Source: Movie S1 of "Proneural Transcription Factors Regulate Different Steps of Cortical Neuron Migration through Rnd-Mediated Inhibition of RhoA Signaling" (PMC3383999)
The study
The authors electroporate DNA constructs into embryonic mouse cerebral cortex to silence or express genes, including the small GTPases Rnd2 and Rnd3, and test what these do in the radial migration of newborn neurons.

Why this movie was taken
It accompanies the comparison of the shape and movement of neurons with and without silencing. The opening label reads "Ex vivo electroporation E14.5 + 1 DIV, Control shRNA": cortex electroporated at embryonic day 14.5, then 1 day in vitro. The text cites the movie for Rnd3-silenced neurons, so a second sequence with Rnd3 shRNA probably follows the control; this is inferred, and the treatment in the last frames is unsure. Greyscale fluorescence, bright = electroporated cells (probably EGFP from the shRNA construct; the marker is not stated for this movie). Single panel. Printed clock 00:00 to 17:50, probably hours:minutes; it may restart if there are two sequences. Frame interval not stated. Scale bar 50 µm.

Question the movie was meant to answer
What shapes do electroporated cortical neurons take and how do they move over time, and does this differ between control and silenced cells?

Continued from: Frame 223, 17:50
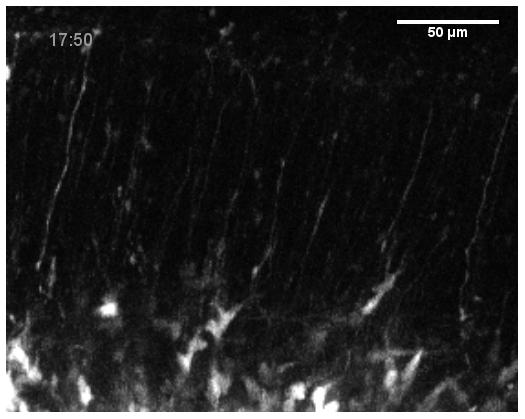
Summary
Newborn cortical neurons migrate by extending a leading process toward the pia and then moving the soma into it, probably through microtubule motors and actomyosin contraction. In the control slice, somata stayed in the deep cluster at first while their processes turned over. By 04:30 a bipolar neuron stood out above the cluster. It climbed about 60 µm in bursts until about 10:30, its leading process shortening between soma and pia and a trailing process, probably the future axon, extending behind. It then stalled, slipped about 9 µm back between 14:00 and 17:50 and put out a side branch from 17:00. Other neurons followed out of step, so spindles occupied much of the slice by 16:40.

In the Rnd3-silenced slice, the first hours brought curling, looping and multi-armed shapes. Some cells polarised from about 07:50. Two then took a single somal step, one of 12 µm into a swelling at 11:00-11:40 and one, probably, of 15-18 µm at 12:20-14:00, but no soma I could follow travelled more than about 20 µm. One forked leading process was largely lost by 17:50. Rnd3 normally restrains RhoA, and its silencing raises RhoA activity in these neurons (PMC3939360), so disturbed actin turnover or excess contraction is a plausible cause, though neither Rnd3 nor RhoA activity was visible.

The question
The movie answers this partly. Many control neurons become slender, radially aligned spindles that climb tens of micrometres in bursts, although many somata also stay deep (10:50 and 16:40). Rnd3-silenced neurons mostly remain near the deep cluster, with angular, oblique or several-armed shapes; some become bipolar yet stall after one step (15:20 and 17:50). Silencing therefore appears to impair sustained somal movement and process control more than the ability to polarise, in line with a role for Rnd3 in locomotion (PMC3939360). The difference in travel is clear between these two sequences, even allowing for the silenced slice sliding about 13 µm sideways and 5 µm inward. The difference in shape is less so, because cells overlap and focus shifts. Some cells that stay deep could be progenitors, since Rnd3 also limits their proliferation (PMC3939360). One slice per condition, with no rescue, cannot establish that Rnd3 loss is the cause.

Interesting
1. Swellings do not always trigger somal jumps. In the control, the leading neuron's swelling from 13:20 and a deep neuron's from 14:20 had no prompt jump, whereas a silenced neuron's swelling at 11:00 was entered within 40 minutes. Nuclear entry may need a separate contractile or motor signal. Confidence is moderate for the variable delay and low for the mechanism; image a nuclear and a centrosome marker with a myosin reporter.

2. The control's leading neuron may switch from migration to dendrite growth. It stops below the pia, settles slightly deeper and gains a side branch at 17:00. Confidence is low to moderate, since this is one cell and a long pause would look similar. Image for another day and stain for layer and dendritic markers.

3. Rnd3-silenced neurons may fail both to repeat somal steps and to keep their leading process. The neuron that stepped at 11:00-11:40 later extends its front while its rear stays, and another cell's process breaks into puncta by 17:30 while nearby fibres keep their brightness. Confidence is low to moderate, since few cells were followed. Test with a RhoA FRET sensor, low-dose ROCK inhibition, an actin-severing cofilin and shRNA-resistant Rnd3, imaged in three dimensions.

